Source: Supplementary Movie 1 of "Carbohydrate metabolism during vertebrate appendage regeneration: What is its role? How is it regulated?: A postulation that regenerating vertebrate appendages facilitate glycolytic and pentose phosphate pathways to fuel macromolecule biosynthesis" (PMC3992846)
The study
The authors discuss how cells may use glucose after a vertebrate appendage is amputated. They draw on their earlier gene expression and imaging work on amputated Xenopus tadpole tails, and propose the tadpole tail as a system for testing these ideas.

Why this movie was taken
It is a general visual example of a vertebrate tail followed after amputation, cited in the introduction; it does not test a metabolic treatment. The file has no caption. The animal is most likely a Xenopus tadpole, but whether X. laevis or X. tropicalis is not stated, nor is any genotype or treatment beyond the cut. It is a single panel in which the tail appears pale on a dark background, with no fluorescent marker described. In the first frame the tail enters from the left and its cut end faces right. The tadpole tail is semi-transparent and contains spinal cord, dorsal aorta, notochord, skeletal muscle and epidermis; none is labelled here. No clock or scale bar is visible, and the frame interval and total duration are not given.

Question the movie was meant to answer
What happens to the shape and size of the tail, and at its cut end, over time after amputation?

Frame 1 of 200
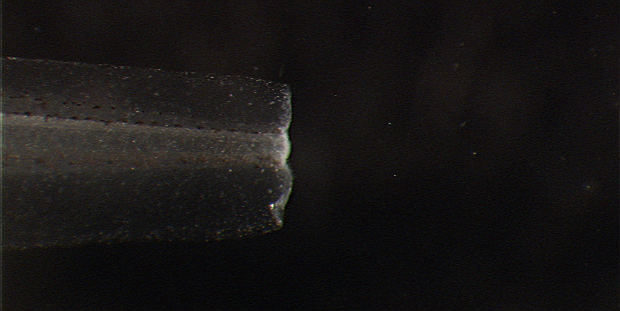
A tadpole tail, most likely *Xenopus*, has lost its tip, and the stump must seal the wound and then rebuild what was removed. Its dense core, where muscle flanks the notochord and spinal cord, scatters more light than the thin fins above and below, which are epidermal sheets enclosing loose mesenchyme. Dark spots along one edge of the core, and scattered into the adjoining fin, are probably melanophores; they suggest that this is the dorsal side.

In a swimming tadpole, muscle bends the tail against the stiff, pressurised notochord while the fins push water. In *Xenopus* tails generally, epidermis covers the cut within hours, inflammatory cells and reactive oxygen species appear, and a regenerative bud forms over about a day. Spinal cord, notochord and muscle then regrow largely from their own lineages, muscle from satellite cells. The movie asks how the stump's shape and length follow from this.

For now the stump is blunt, with no regenerate beyond the cut. The core and both fins end at nearly the same level, and the edge bulges at each, with notches between them. The bright rim is probably contracted or gathering epidermis and damaged tissue, densest over the core, but this view cannot show whether the wound is sealed.

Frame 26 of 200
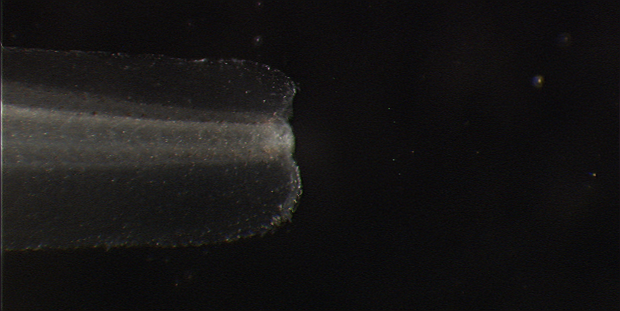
The stump is remodelling its wound rather than lengthening. The core barely advances, but its cut end changes from a thin bright rim toward a rounded plug that scatters light well back into the stump. These frames cross-fade the first photograph into a later one, and frame 26 is about two-thirds of the way, so the direction of change is real but its onset, pace and in-between shapes are not recorded. Probably the wound epidermis is thickening over compacted, damaged muscle and notochord while inflammatory cells gather; in *X. tropicalis* they have accumulated in the muscle-bearing stump by 6 hours (PMC3247858). Without a cell marker I cannot call the plug a regenerative bud.

The fins reshape more than the core. Their square corners round off, the ventral fin bulges slightly past the core, and an indentation appears where the dorsal fin meets it. Epidermal cells are probably crawling and pulling along the margin, with the soft mesenchyme yielding. The margin also becomes beaded, which may reflect rounding or shedding surface cells.

The melanophores fade as a pale band widens beside the core, so the tail has probably rolled between photographs, although pigment aggregation could contribute.

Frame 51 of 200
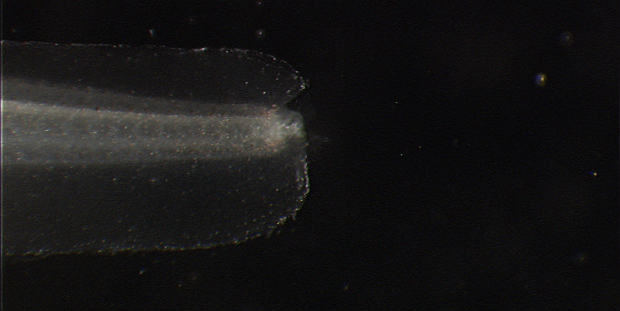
The stump has healed into a rounded, plugged end with little outgrowth yet. In the photograph reached at frame 40, dense, light-scattering tissue caps the core, the fin corners are round, and a deep V-shaped cleft separates the dorsal fin from the core, while the ventral fin bulges just past it. A dorsal constriction is typical of *X. tropicalis* tails 6 hours after the cut (PMC3247858), so the cleft is probably a normal part of early wound contraction rather than a chance tear. The plug is probably thickened epidermis over damaged tissue and inflammatory cells. The tail is also about a tenth wider at its visible base than when cut, through growth or a slight roll.

From frame 41 the tail cross-fades into another photograph, and by frame 51 it is about a quarter of the way. The translucent film spanning the cleft and the faint wisp beyond the plug are therefore overlays of tissue in that later photograph, lying beside the cut margin of the earlier one. They show that translucent tissue, probably wound epidermis with cells beneath it, grows out between the two, but not when or how. The plug's ragged interior and the filling ventral notch are equally unsafe as steps in healing. Proliferation cannot be judged here.

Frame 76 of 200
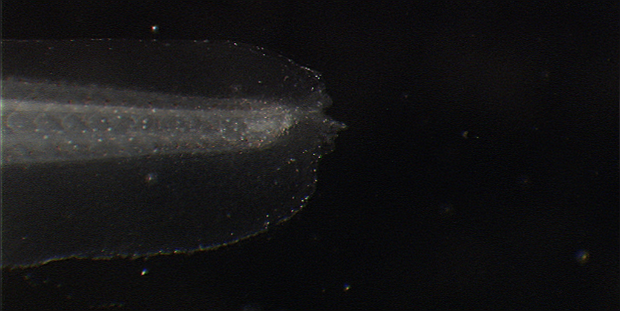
The stump has largely closed its dorsal gap and built translucent tissue beyond the old core. Where the cleft was, the dorsal fin now meets the core in a small lobe, with an indentation between it and a ragged point at the tip. Epidermis and fin mesenchyme have probably bridged the gap. Frame 76 is nearly a full photograph, but the frames before it blend two, so the apparent narrowing to a slit does not show how or when the cleft closed.

The dense plug has given way to a rounded, tapering core end that has hardly advanced, while less opaque tissue extends about one core thickness beyond it. Damaged muscle and notochord have probably been cleared or compacted, with regenerating cells occupying the new space. This fits an early regenerative bud: in *X. tropicalis*, 65% of tails have new tissue beyond the notochord by 24 hours, with locally raised cell division (PMC3247858). No new notochord, spinal cord or muscle is identifiable.

The ragged point is probably new fin epidermis protruding at the tip, although extruded cells are not excluded. Both fins advance modestly, and the ventral fin widens toward its base, so growth is not confined to the wound, unless the tail has rolled between photographs.

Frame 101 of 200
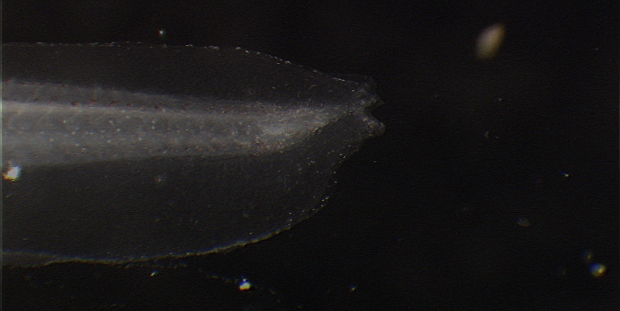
The stump moves from wound remodelling to axial outgrowth. In the photograph at frame 80 the core still ends in a rounded taper with translucent tissue beyond; from there the tail cross-fades toward a later photograph in which the core is drawn out into a long wedge. Frame 101 is about halfway. The elongation is real, but the quicker tip after frame 81 only marks the handover from one blend to the next, and the time between photographs is unknown. Probably cells in the regenerative bud are proliferating and rearranging lengthwise, with spinal cord and notochord precursors pushing out from the stump, but these tissues cannot be told apart here.

Outgrowth is lopsided: the wedge aims at the dorsal side of the tip, its ventral face slanting. The dorsal fin tapers alongside it, while the ventral fin advances less, leaving a concave shoulder. Uneven growth or tethering by the healed dorsal junction could explain this.

The indentation left near the dorsal cleft is now a distinct notch between two small lobes, carried forward on the tip. It is probably the same feature, although it is not followed continuously. The ragged point becomes the blunter ventral lobe, so it was probably attached living tissue rather than shed cells.

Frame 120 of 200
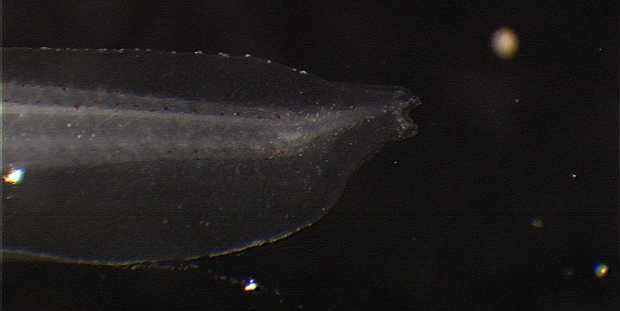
The regenerate is now a distinct outgrowth. Frame 120 is a complete photograph; compared with the one at frame 80, its tip lies more than a core thickness further out, while the dense patch marking the old core's end has moved far less. The even advance between them comes from blending, so it says nothing about a steady growth rate. The tip still carries two lobes and a notch, so most new length probably lies between the old core and the tip, with axial tissue extending there and pushing the healed wound edge ahead, by division, lengthwise rearrangement or both.

The wedge is longer, slimmer and smoother, and the dense patch at its base is smaller, probably as damaged tissue is cleared and regenerating cells align. In *X. tropicalis* a regenerating notochord and spinal cord are present by 48 hours (PMC3247858), but they cannot be distinguished here.

The fins lag: the ventral shoulder is deeper and the dorsal margin has a matching concavity, leaving narrow fin strips along the outgrowth. The ventral margin has lost most of its beading, consistent with settling epidermis, though focus may contribute. Melanophores are clearer along the dorsal core, so their earlier fading was probably tilt, focus or pigment aggregation rather than cell loss.

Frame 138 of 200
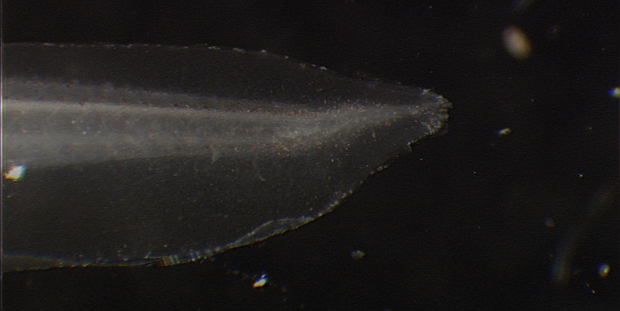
The regenerate is filling out as well as lengthening, with the fins catching up with the axis. Frame 138 is a little under halfway through a cross-fade from the photograph at frame 120 to a later one, so it shows the direction of change rather than a recorded moment. The tip moves ahead about three times as far as the dense patch at the old core's end. The ventral shoulder fills toward a nearly straight slope, and the dorsal concavity flattens too. Fin epidermis and mesenchyme are probably expanding along the outgrowth, restoring the surface that pushes water, so the fin lag was temporary.

The two tip lobes give way to one blunt, ragged end, so epidermis has probably bridged the notch between the photographs. The thin, translucent filling seen across the notch is the later tip overlaid on the earlier one, and cannot show how or when it closed.

The wedge looks broader and softer-edged mainly because two outlines overlap. More specks lie in and around it, perhaps scattered mesenchymal or pigment cells. The ventral margin is beaded again, so the epidermal settling I inferred either did not last or was a matter of focus. Its local doubled line is at least partly two outlines superimposed and is weak evidence of folding.

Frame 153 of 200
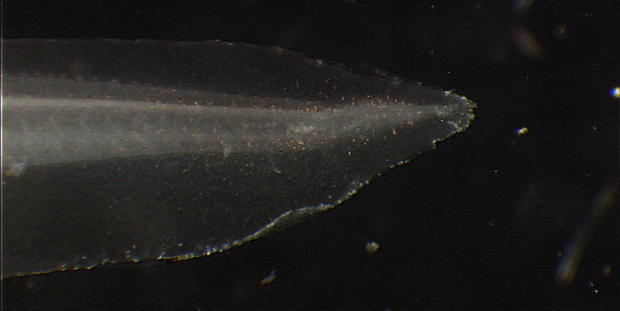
The regenerate keeps elongating between the old core's end and the healed tip. By now the frames are about four-fifths of the way into the later photograph; compared with frame 120 the tip is advancing about three times as far as the small dense patch marking the old core's end. The tissue between them is therefore extending, probably by division and lengthwise rearrangement, and carrying the wound edge along. The axial wedge becomes slimmer and stays continuous almost to the tip. The even pace comes from the cross-fade and is not a growth rate.

Chevrons in the stump, faintly visible earlier, stand out more clearly, marking boundaries between segmented muscle blocks; focus or tilt probably explains the difference. None is visible in the regenerate. In *X. tropicalis*, regrown muscle lacks this segmentation (PMC3247858), but here it may simply be too immature or out of focus. Probable pigment cells show more distinctly along both sides of the core and into the wedge. In *X. laevis*, melanophores of the regenerate come from pre-existing precursors (PMC1890292), so these may be spreading in or maturing.

The fins widen modestly near the base. The ventral margin draws inward into a shallow indentation, so the straight slope I described was not lasting; local buckling or tethering could explain it.

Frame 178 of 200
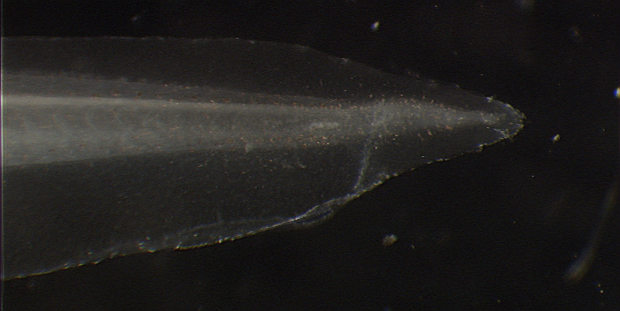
The regenerate has healed to a single end and is straightening. In the photograph reached at frame 160 the notch is gone, the axial wedge runs almost to a rounded, ragged tip, and the ventral margin is beaded with a shallow indentation; no band crosses the ventral fin. From frame 161 the tail cross-fades toward another photograph, and frame 178 is nearly halfway. The tip moves outward much further than the dense patch at the old core's end, so new tissue is still extending between them, and it shifts ventrally, more nearly into line with the stump. Uneven growth or tension is probably evening out, so the dorsal bias was at least partly temporary, although a roll of the tail between photographs could contribute.

A pale band fades in across the ventral fin beyond the old core's end, running from the margin to the wedge. It belongs to the later photograph, so its slow emergence is not a recorded process and it may have formed at any time after the frame 160 photograph, even during handling. It could be a crease in the thin fin, lifted epidermis or a scar; a vessel or nerve cannot be excluded without a marker. The doubled ventral edge partly overlays two outlines, so it does not by itself show buckling.

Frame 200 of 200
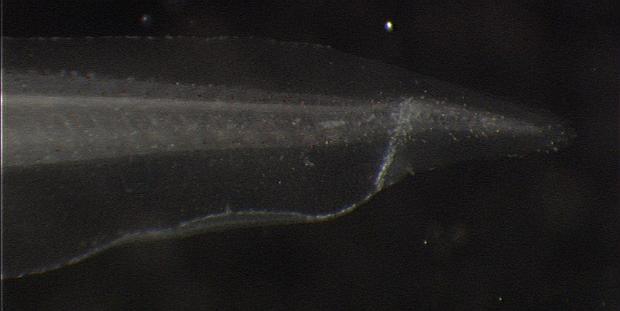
The regenerate is longer in this last photograph than in the one at frame 160, so lengthening had continued. The tip has advanced about four times as far as the dense patch marking the old core's end, and the new tissue beyond that patch now measures about four times the thickness of the nearby core. Whether growth was slowing cannot be told without dates for the photographs. The wedge is slimmer and slants ventrally; the dorsal bias has gone, through uneven growth or tail roll.

The pale band is sharp here and reaches across the wedge. At its foot it runs smoothly into the ventral margin, with a thin triangular flap beyond it, and further back the margin is doubled and drawn inward, narrowing the ventral fin. Together these favour a fold over a scar: probably the thin fin edge has creased or curled, either because the axis outgrew or bent it or because of how the tail lay when photographed. The band was absent at frame 160, so its history is a single image.

The tip's ragged edge is faint, but loss of focus there prevents calling it epidermal smoothing. Stump chevrons persist; no segmented muscle is identifiable in the regenerate.

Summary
The tadpole tail, most likely *Xenopus*, remodelled its cut stump and then grew a tapered replacement. In *Xenopus* generally, wound epidermis covers the cut, a regenerative bud forms, and spinal cord, notochord and muscle regrow largely from their own lineages; no marker shows those steps here.

The movie is built from six photographs, at frames 1, 40, 80, 120, 160 and 200, with the frames between them blended. Between frames 1 and 40 the fin corners rounded, dense tissue plugged the core, and a deep dorsal cleft opened. By frame 80 the cleft had largely closed, leaving a notch, and translucent tissue extended beyond the old core. By frame 120 the axis had drawn out into a wedge leaning dorsally, with two tip lobes and lagging fins. By frame 160 the notch had bridged and the fins had filled in. By frame 200 the outgrowth was longer and pointed slightly ventrally, and a band, probably a fold, crossed the ventral fin.

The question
The movie answers the question partly. It shows the sequence of shapes clearly: a blunt stump (frame 1), a rounded, plugged and cleft end (frame 40), a ragged translucent cap (frame 80), a narrow, two-lobed outgrowth (frame 120) and a pointed tail (frames 160 and 200). The regenerate ends about four times as long as the nearby core is thick, and the tail also widens by about a quarter at its visible base, although roll contributes uncertainty. At the cut end, healing and clearing of dense tissue precede outgrowth. What happened between photographs was not recorded, so the pace of growth, the moment each gap closed and the way it closed cannot be read. Absolute size, tissue identities, cell division and final recovery are not shown.

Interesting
From frame 80 on, the regenerate gains roughly one core thickness from each photograph to the next. That looks like steady growth, but the photographs are undated and may be unevenly spaced, so it cannot separate constant from accelerating growth. I am confident of the blending, and moderately confident of the lengths. Dated images at short intervals, with EdU pulses and tracking of photoconverted cells, would give the rate and locate division and stretching.

The dorsal cleft at frame 40 resembles the dorsal constriction described as typical of *X. tropicalis* tails 6 hours after amputation (PMC3247858), so it is probably a normal early response. The outgrowth then leans toward that side before straightening. The healed cleft may have tethered it, or growth may have been uneven; tail roll between photographs limits my confidence. Following many tails from two angles would show whether deeper clefts predict a stronger lean.

The late band joins the ventral margin smoothly, as if the fin's edge had folded over near the base of the outgrowth. It appears in one photograph only. Unequal growth of old and new fin could buckle it, but so could mounting. A fold is likely; its cause is a guess. Rephotographing the same tail after remounting, then optical sections with a membrane label, would distinguish fold, scar and mounting effects.

